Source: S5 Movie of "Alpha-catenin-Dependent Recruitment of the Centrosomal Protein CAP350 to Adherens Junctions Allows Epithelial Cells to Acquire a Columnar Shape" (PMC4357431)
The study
The authors deplete CAP350 with lentiviral shRNAs in MDCKII cells (a dog kidney epithelial line), grown as sheets or as cysts, and test what this does to cell-cell junctions, microtubules and cell shape.

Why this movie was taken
It is the control recording for subconfluent, not yet polarised cells, to be compared with CAP350-depleted cells and with cells left to polarise for four days. The cells carry a tetracycline-inducible Ruby-EB3 and were filmed 12 h after tetracycline was added. EB3 binds the plus ends of microtubules, so growing ends appear as short bright comets; the single grey channel is Ruby-EB3. It is not fully clear whether these controls were uninfected or carried a control lentivirus. One panel, 13 frames, one every 24 s, from 0 to 288 s (clock printed at top right). No scale bar is visible in the frames.

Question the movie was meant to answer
In control subconfluent cells, where are growing microtubule ends found, how many are there, and how do they change over about 5 min?

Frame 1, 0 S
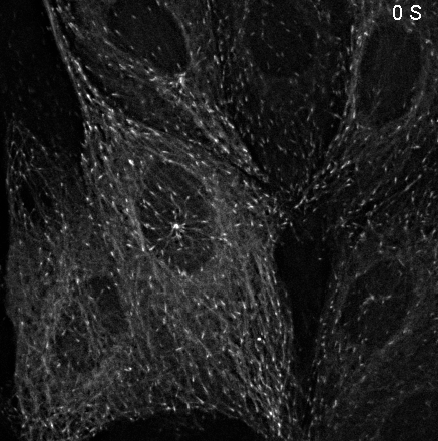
These are subconfluent MDCKII cells, spread flat, and the system under study is their growing microtubules. Tubulin adds mainly at plus ends, and EB3 binds the freshly assembled stretch there, falling off as that stretch matures or the end stops growing. Each comet therefore reports one microtubule that is elongating now; paused, shrinking or stable microtubules are largely missed. The dark wedge beside the central cell and the dark area outside its upper edge still contain a few very faint comets, so they are at least partly covered by cells expressing little Ruby-EB3 and are not simply empty gaps.

In non-polarised cells many microtubules start at the centrosome, whereas polarised epithelia are known to shift to mostly non-centrosomal arrays. This control sets the baseline against which CAP350 loss and polarisation will be judged.

At 0 s the central cell has an active centrosome: comets and faint tracks radiate like an aster from one bright focus overlying the dim nuclear area. A second cell has a bright focus beside its nucleus, probably also its centrosome. Yet most comets lie far from these foci, spread through the cytoplasm and dense along cell margins and tapered corners, where they align with the long edges. Those ends could belong to long centrosomal microtubules or to others nucleated or anchored elsewhere; one frame cannot say. The brighter cells also show faint microtubule lattices, probably from higher Ruby-EB3 expression, so comet brightness should not be compared between cells.

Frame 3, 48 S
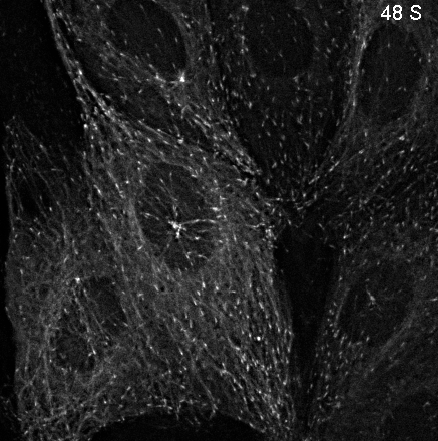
The microtubule arrays are turning over while their overall layout holds. The central cell's centrosome stays in place, but the comets around it are replaced: short, thick rays crowd close to it at 24 s, and by 48 s a long curved track runs toward the nuclear edge. A second bright point now sits close to the main focus, about a tenth of the nuclear length away, at both 24 and 48 s. It could be a second organising site or newly started ends lying together. The rays fit repeated nucleation here, with each new microtubule growing outward. EB3-marked ends grew about 11 micrometres per minute in another cell study, with growth phases averaging only about 7 s [PMC4911123], so at 24 s intervals most comets belong to new growth events and their direction is inferred.

The focus beside the second cell's nucleus also persists, which strengthens its reading as a centrosome. A dimmer cell beyond the dark wedge has a weaker, changing aster over its nucleus, so centrosomal output, or the Ruby-EB3 level that reveals it, differs between neighbours.

Peripheral comets remain abundant and aligned with cell edges, with no obvious change in number. One round spot in the central cell barely moves, so it is probably an aggregate rather than a growing end.

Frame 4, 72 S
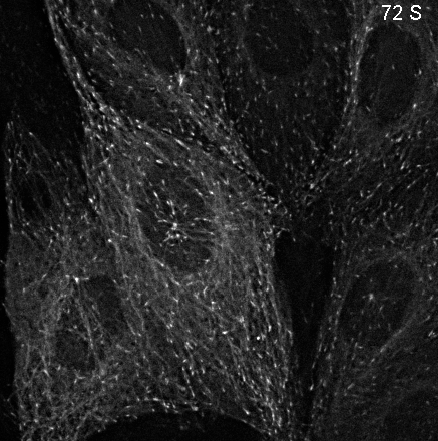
The central cell's centrosome keeps sending out microtubules, but the growing ends now occupy different paths. The long curved track at 48 s is no longer distinct; several thinner tracks cross the same side of the nuclear area, some with a bright spot at the outer end, as expected if plus ends grow outward. More comets now lie on the side facing the upper neighbour. The second bright point persists beside the main focus and now has short comets clustered around it, so there are an upper spot and a lower cluster. Its return at the same place from 24 s onward favours a second organising site, perhaps the other centriole, over a chance group of ends, though no centriole marker confirms it.

The upper neighbour's focus persists with a changed shape, while the dim cell beyond the dark wedge shows little more than a small spot where its aster was. The lower-left cell also keeps a bright juxtanuclear focus, probably another centrosome. Comets remain abundant along cell borders, so growth continues across the cytoplasm without clear net change. The round spot still has not moved, supporting an aggregate.

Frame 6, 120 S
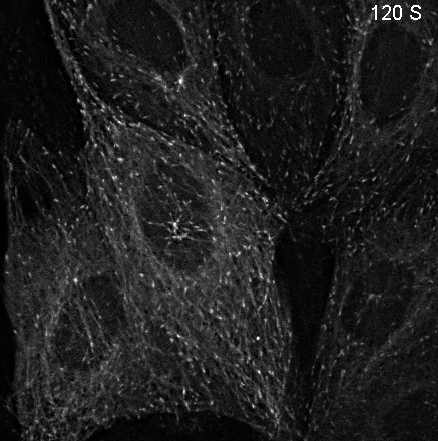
The central cell's centrosome keeps starting microtubules, while its two sites move slightly apart. Their separation grows from about a tenth of the nuclear length at 72 s to about an eighth at 96 and 120 s. The strongest visible output also shifts: at 96 s, thick tracks run mainly toward the cell side facing the dark wedge, with short rays below the focus. By 120 s, a thin track also reaches the opposite nuclear edge and shorter rays surround the upper spot. New ends starting at slightly different times would produce this without the centrosome turning.

Two neighbouring sites that persist while changing their spacing fit two loosely linked centrioles or duplicated centrosomes better than a chance cluster of comets, though no centriole marker confirms it. The lower position is less exact than the upper, because comets crowd it.

The dim cell beyond the dark wedge has rays at its focus at 96 s and shorter ones at 120 s, so its weak aster at 72 s was temporary. Peripheral ends remain abundant and edge-aligned, with no clear net change in number.

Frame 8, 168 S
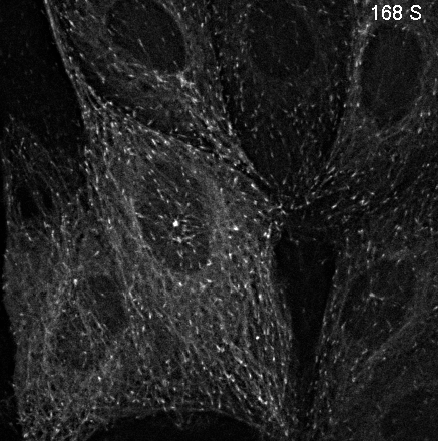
The central cell's centrosome changes the arrangement of its growing ends without any clear loss of total growth. At 144 s short rays still touch the upper spot and a long track runs toward the dark-wedge side. By 168 s the upper spot is round and nearly bare, while separate comets lie over the nuclear area, many in lines pointing toward the upper neighbour. The number of comets around the two sites together stays about the same, so this looks like a local lull at the upper site and not a halt in output. The detached comets may be ends that left the centrosome, but the sampling cannot trace them back. The bright spot may be newly started ends still packed together, or EB3 held around the centrosome, since EB3 is known to localise to centriolar satellites in other cells [PMC4518901].

The lower cluster persists and still bears short comets. It now lies about a seventh of the nuclear length from the upper site, farther than at 120 s, so the pair has separated further.

The upper neighbour's focus spreads into a dimmer patch, with a second, weaker spot off to one side. The dim cell's aster keeps rays at 168 s. Peripheral ends stay abundant; comets look crisper at 168 s, but a slight focus shift could explain that, so I would not call it more growth.

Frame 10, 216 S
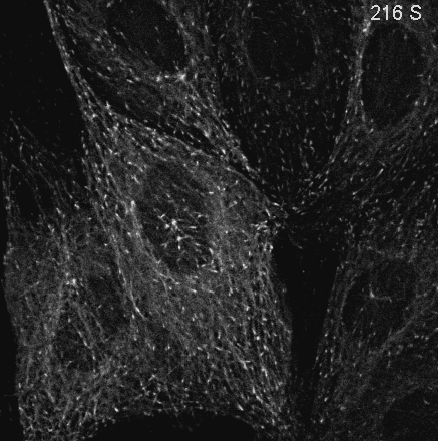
Short microtubule rays are visible again at the central cell's upper site after its nearly bare moment at 168 s. By 192 s that spot carries short rays, and the lower cluster has tightened into a second bright point with a fan of rays toward the dark-wedge side. At 216 s both points bear rays, the upper one also on the side away from the wedge. Comets around the pair remain about as numerous as before, so the rays show local changes in a continuing output and need not mark a new round of growth. Two compact sites, each with its own rays and still about a seventh of the nuclear length apart, strengthen the reading of two centrioles or two duplicated centrosomes, still without a marker. The separate comets toward the upper neighbour have thinned, as expected if those ends grew on into the cytoplasm or stopped, while curved tracks now reach the lower nuclear edge.

The upper neighbour's focus becomes compact at 192 s and spreads again by 216 s; its weaker side spot persists. The dim cell's rays are faint at 192 s and two are distinct at 216 s. Peripheral ends remain abundant and edge-aligned, without a clear net change, so most visible growth still lies away from the foci.

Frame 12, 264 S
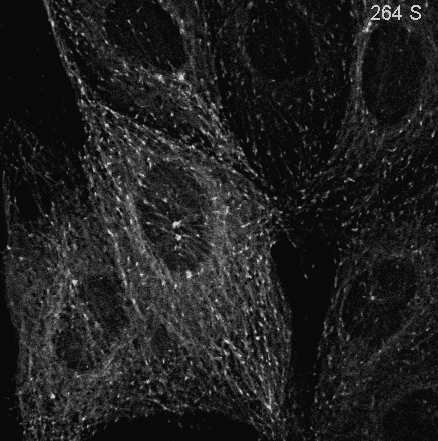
The central cell's two centrosomal sites again differ in their visible output, then both look compact, while their separation begins to shrink. At 240 s the lower site bears thick rays on both sides while the upper has only short stubs. By 264 s both are bright points, and thin tracks cross the nuclear area toward opposite edges, several on the side away from the dark wedge tipped by comets, as expected of ends growing outward. The two sites now lie about an eighth of the nuclear length apart, closer than at 216 s, so the pair may be held loosely and not separating steadily. The bright points persisting through these changes favour EB3 held around the centrosome, though newly started ends could still contribute.

A bright spot appears at the lower nuclear edge at 264 s; a single frame cannot separate converging ends from an aggregate.

The upper neighbour's main focus is compact again beside the weaker spot present earlier, and the dim cell keeps a short bright stub at its focus at both times. Peripheral growth continues without clear net change in number, with comets toward the central cell's lower tapered corner lying in long parallel files, probably guided by existing microtubules or the cell edge.

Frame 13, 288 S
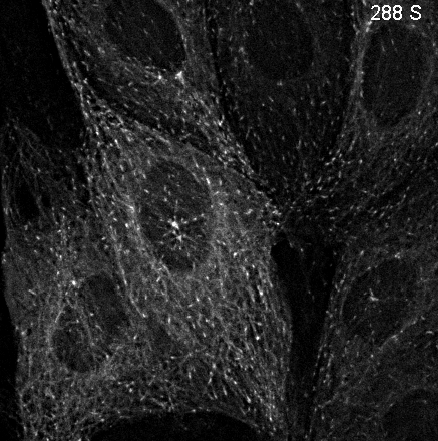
The central cell's centrosome shows both sites active together: at 288 s short rays surround the upper and lower points, and a row of comets leads from the upper one toward the nuclear edge. The sites remain about an eighth of the nuclear length apart, as at 264 s. In the dim cell beyond the dark wedge, the aster shows two clear rays. The arrangement of rays thus keeps changing, but 24 s sampling and a steady number of comets around the central pair give no sign of a rhythm. The upper neighbour keeps its two spots, which are farther apart than the central pair and may be a second split centrosome.

The bright spot at the lower nuclear edge has gone, which favours briefly converging ends over a lasting aggregate. The round spot still has not moved.

Peripheral ends remain abundant, though the files near the lower corner look less orderly and the lower-left lattice is clearer. The recording's contrast also changes late in the movie, so neither is good evidence of altered growth. Over about 5 min, then, these control cells combine active centrosomes with far more growing ends across the cytoplasm and margins, without clear net change. Where those distant microtubules began remains unresolved.

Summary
These subconfluent MDCKII cells keep a steady overall microtubule layout while the growing ends within it are replaced. Ruby-EB3 marks only plus ends elongating at that moment. In the central cell, the centrosome radiates an aster over the nuclear area at 0 s. A second site is visible beside the main focus from 24 s and lasts to 288 s. The two sites move apart, from about a tenth of the nuclear length at 24–72 s to about a seventh at 144–216 s, then lie about an eighth apart at 264–288 s. Their rays keep rearranging: the upper site is nearly bare at 168 s while the lower bears comets, and both carry rays at 216 and 288 s. The number of comets around the pair varies no more than chance would give, so these are local changes within continuing output and no bursts or cycles are shown. The dim cell's rays also vary, and foci beside the nuclei of the upper and lower-left cells persist. Throughout, many more ends grow across the cytoplasm and along cell edges, where they align with the margins, probably guided by existing microtubules or the cortex. Growth direction is inferred, because 24 s sampling does not allow single comets to be followed.

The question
Growing ends occur at centrosomal asters, throughout the cytoplasm, over nuclear areas, and densely along margins and tapered corners. In the central cell, roughly 320–350 comet-like spots are detected per frame, including some microtubule-lattice fragments; only about one in twenty lies close to the two centrosomal sites. After allowing for a contrast change in the last four frames, this count varies by only a few per cent and shows no trend over 288 s. Crowding makes the count insensitive, so a change of about a tenth could be missed. Comet positions change between frames, so a steady number hides continual replacement. The movie thus answers where growing ends are and that their number is broadly steady, but not where the distant microtubules began or how fast they grow. One control recording cannot show the effect of CAP350 loss or polarisation.

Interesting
1. The central cell's two centrosomal sites change their spacing and at times differ in rays (168 and 240 s). They may be loosely linked centrioles or duplicated centrosomes with separate nucleating or anchoring capacity. In cultured human cells, centrosomes more than 1.5 µm apart are counted as split and occur in about 10% of cells [PMC5918241]; this movie has no scale bar to compare. Two sites are fairly certain and the change in spacing moderately so; their identity is not. Test: image EB3 with centrin and a mother-centriole marker such as ninein, every 1–2 s.

2. Two cells have asters over the nuclear area, while others have foci beside the nucleus. The overlying centrosomes may sit above the nucleus, perhaps an early step toward apical positioning, or below it. The projected difference is clear; its meaning is a guess. Test: z-stacks with centrosome and nuclear markers, followed as cells become confluent.

3. Comets are densest in tapered corners and along margins, including those of the central cell and its upper neighbour; the meeting point at the tip of the dark wedge is also rich but not the richest place. Existing microtubules may funnel ends there, or young contacts may capture them; overlapping thin cell edges could also crowd them. The enrichment is moderately certain, its cause uncertain. Test: co-image E-cadherin, track comet direction and lifetime, and disrupt contacts by calcium removal.

